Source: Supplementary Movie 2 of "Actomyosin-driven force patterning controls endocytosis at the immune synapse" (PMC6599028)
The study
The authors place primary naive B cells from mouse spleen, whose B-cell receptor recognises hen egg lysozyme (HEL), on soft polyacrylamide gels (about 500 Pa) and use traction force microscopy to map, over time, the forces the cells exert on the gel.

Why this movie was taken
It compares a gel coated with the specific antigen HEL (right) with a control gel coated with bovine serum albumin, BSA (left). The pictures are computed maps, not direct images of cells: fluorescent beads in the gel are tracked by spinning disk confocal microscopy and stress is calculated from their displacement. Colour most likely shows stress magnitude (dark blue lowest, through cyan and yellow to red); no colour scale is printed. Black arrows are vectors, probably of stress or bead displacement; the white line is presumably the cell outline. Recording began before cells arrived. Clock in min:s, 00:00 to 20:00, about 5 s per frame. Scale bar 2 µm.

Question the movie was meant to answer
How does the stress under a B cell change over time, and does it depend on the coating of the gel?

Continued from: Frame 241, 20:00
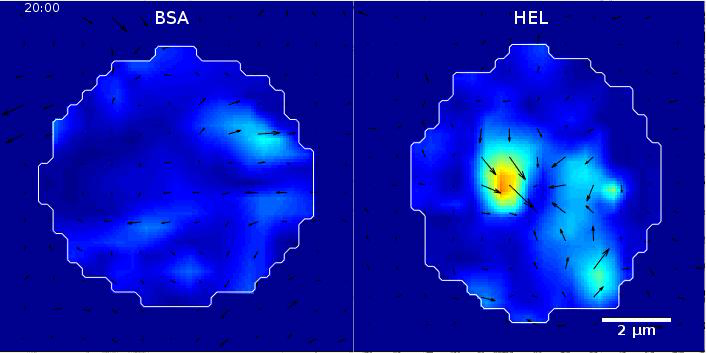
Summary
A B cell whose receptor binds HEL can pull on surface-held antigen, probably through actomyosin coupled to antigen-bound receptors, and the soft gel deforms to balance it. After 00:05 the cell shifts by about 1–2 µm and settles by roughly 00:45, with patchy, intermittent loads. Opposed inward pulling appears briefly at 01:25–01:30, strengthens at 02:05 and becomes more radial by 02:45. The cell then contracts in irregular bursts around one lightly loaded centre, with lulls near 04:00, 07:10, 12:50, 14:35, 15:30 and 18:20. Strong coordinated pulls appear around 05:35–06:00, 07:40, 10:10–11:45, 13:40, 16:40 and 17:20, and the strongest comes late, from 18:45 to 19:20. Load shifts between sectors within seconds. The footprint stays about 7–8 µm wide, shrinking only from about 50 to 45 µm², so force grows without net spreading or clear detachment. The contractile layout therefore probably outlasts individual receptor–antigen links or pulses of myosin activity. On BSA, weak to moderate patches come and go, often pointing outward, with occasional strong peaks lasting seconds and no sustained convergence.

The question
This movie answers it partly. Average stress on HEL matches BSA until about 02:00, then exceeds it except during lulls, fluctuating rather than holding a plateau. Its bursts also grow: from 02:00–05:00 to 15:00–20:00 the excess of HEL over BSA in average load roughly doubles and the summed inward pull more than triples, while net inward pull on BSA stays near zero. Coating therefore appears to matter most for organised, centripetal force. Peak stress separates the gels less well, because single-frame foci on BSA rival or exceed HEL (03:20, 13:50, 15:55, 18:25). The BSA outline never changes, so contact there is unproven; a companion recording gives a contracting wild-type cell a similarly fixed outline, so the mask does not exclude a cell either. The BSA zero at 00:00 is probably the reference frame. One recording per coating, without a printed scale, cannot establish a general or quantitative antigen effect.

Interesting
1. The cell repeatedly loses and rebuilds force around the same region, within 10–20 s (07:20 to 07:40; 14:40 to 14:55; 18:20 to 18:30). The network's layout may persist while myosin activity or antigen links fail. In a companion recording from this study a myosin II-deficient cell shows almost no load beside a wild-type cell, and in other work inhibiting myosin IIa strongly impairs antigen extraction while leaving most actin foci in place (PMC6917489). The recurrence is clear; the trigger of each release is not. Imaging myosin II, F-actin and labelled HEL during traction recording, with acute myosin inhibition, would separate these.

2. The left flank reloads near one spot (17:00, 17:25, 17:50, 18:40, 20:00), dropping out in between, which suggests a preferred site of dense receptor–antigen links. I am moderately sure of the site and unsure of its identity. Tracking receptor and antigen clusters there would show whether they survive unloading, disperse or are extracted.

3. Some foci point outward or reverse within 5 s, as around 09:50–09:55. They could be local protrusive pushes, but bead-tracking ambiguity is at least as likely, since one site on BSA points outward at 09:55 and inward at 12:40, 13:50 and 15:55. Cell-free gels, denser beads, faster three-dimensional tracking and a membrane label would test this.

